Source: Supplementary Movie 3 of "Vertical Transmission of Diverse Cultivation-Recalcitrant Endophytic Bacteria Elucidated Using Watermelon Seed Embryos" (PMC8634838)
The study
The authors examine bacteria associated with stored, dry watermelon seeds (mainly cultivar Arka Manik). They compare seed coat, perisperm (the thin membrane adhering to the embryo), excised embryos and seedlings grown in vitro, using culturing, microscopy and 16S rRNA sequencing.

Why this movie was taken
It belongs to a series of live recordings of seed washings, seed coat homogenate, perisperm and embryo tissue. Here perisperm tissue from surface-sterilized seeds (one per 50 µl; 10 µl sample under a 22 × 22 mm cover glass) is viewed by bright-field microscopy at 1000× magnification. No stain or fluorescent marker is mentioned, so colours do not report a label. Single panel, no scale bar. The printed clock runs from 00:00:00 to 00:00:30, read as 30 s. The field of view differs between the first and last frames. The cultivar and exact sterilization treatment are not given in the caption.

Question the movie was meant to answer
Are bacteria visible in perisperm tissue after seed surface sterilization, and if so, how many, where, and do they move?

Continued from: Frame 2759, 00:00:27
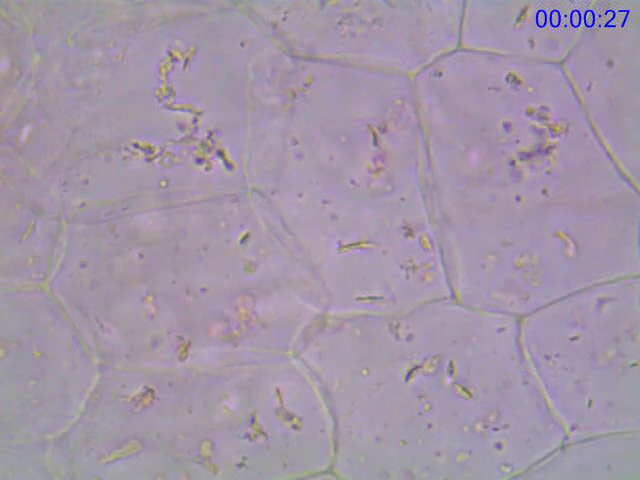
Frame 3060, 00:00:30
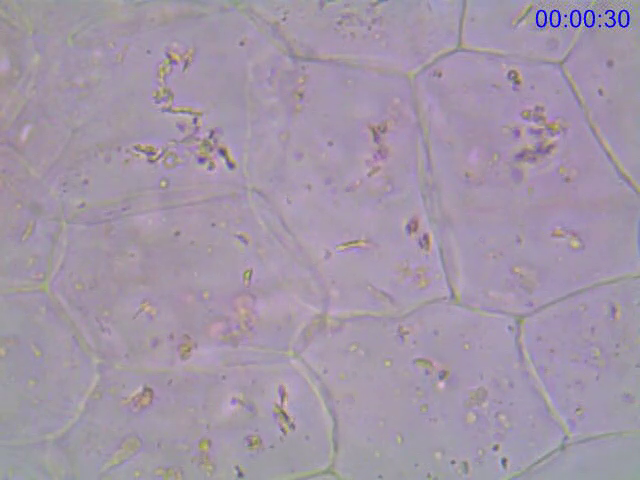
The perisperm's loose bodies keep tumbling in depth as well as in plane, while the walls stay sharp. The slender rod near the sliver's lower wall, dark and distinct until 28 s, fades within about half a second to a pale, broad outline and then tilts the other way, so it has probably dropped out of the focal plane. In the cell across that wall, one rod alternates between sharp and blurred, and a paler elongated body softens into a diffuse patch. In the next cell along, a blurred body lying flat turns upright within about 0.2 s near 29 s, having been upright two seconds earlier.

Below the chain, the two neighbouring bodies exchange clarity at about 29 s: the lower one sharpens into an upright rod while the upper one fades. The upper one then partly returns by 30 s while the lower stays sharp, so they are probably separate and tilting independently. The sliver looks slim again, so its fork was probably a matter of orientation. The chain keeps its main kinks, while a globule's bent arm in another cell swings flat without detaching, suggesting a joined assembly.

The perisperm thus holds many particles, apparently within intact cells and some bacterial in shape, mixed with probable reserves and debris. Their motion needs only Brownian forces; this movie alone does not establish bacterial identity, viability or active swimming.

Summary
The perisperm is a covering of thin-walled polygonal cells, in cucurbits derived from nucellus with thin residual endosperm. Here its walls stay intact while small bodies move in what is probably fluid inside the cells. At 0 s, dozens of dots, short rods, clusters and rounded globules lie within the cell outlines. Between 3 and 7 s, some rods turn independently while walls and many clusters shift together as the specimen moves. From 7 to 15 s, focus changes reveal sloping walls and bodies at several depths, and near 13.5 s a second, fainter wall network shows another cell layer. Between 15 and 20 s, with walls nearly still, the splinter and a neighbouring clump rotate differently, the clump through about 75 degrees, so even larger aggregates are loose. At 20 s, a well-stocked cell borders almost clear ones. From 23 to 30 s, a kinked chain keeps its main shape while nearby rods tumble and fade in and out of focus. Reversing, unsynchronised turns with little net travel fit Brownian motion. Nothing visibly swims or crosses a wall.

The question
The movie answers this partly. Bodies of bacterial size and shape are visible after surface sterilization, dozens per field but unevenly spread (0, 7, 15 and 30 s). Without a scale bar, their size is judged only against the plant cells. Most appear within cell outlines, singly or in clumps, and the loaded and clear neighbours at 20 s favour containment, although projection leaves other layers possible. Many rotate or jostle, most clearly at 15–20 and 23–30 s. In the cells followed at 14–19, 20–22 and 23–27 s, small bodies show no lasting direction: straight stretches are no commoner than random stepping would give, so no sustained swimming is seen. That does not rule out bacteria, because non-swimming cells also jostle; in banana tissue, intracellular particles with Brownian-like motion were identified as live bacteria only after vital and SYTO-9 staining (PMC4038436). Reserve droplets and cytoplasmic debris are probably mixed in, so a reliable bacterial count is impossible. Identity and viability remain unproven, and surface survivors or contamination during preparation cannot be excluded.

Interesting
1. Adjacent cells differ sharply in contents at 20 s: the dotted cell has more than ten times as many distinct bodies per area as its clear neighbours. Separate colonisation, or uneven breakdown of reserves, could explain this. I am fairly sure of the contrast, less of the cause. Confocal stacks with a wall stain, bacterial 16S FISH and a lipid dye would separate these, with nonsense-probe and aseptic-preparation controls.

2. The chain keeps its main kinks from 23 to 30 s while neighbouring bodies tumble. It could be linked bacteria in a matrix or a cytoplasmic strand carrying granules. I am moderately sure it is held together, unsure of what. FISH plus matrix and protein stains, then electron microscopy, would test this.

3. Rods and aggregates rotate within seconds, suggesting cell interiors that are fluid and largely free of dense cytoplasm, perhaps after rehydration in the mount. Confidence is moderate. Tracking inert particles introduced into cells, or imaging dry tissue during wetting, would test it; comparing trajectories before and after fixation would help detect active movement.

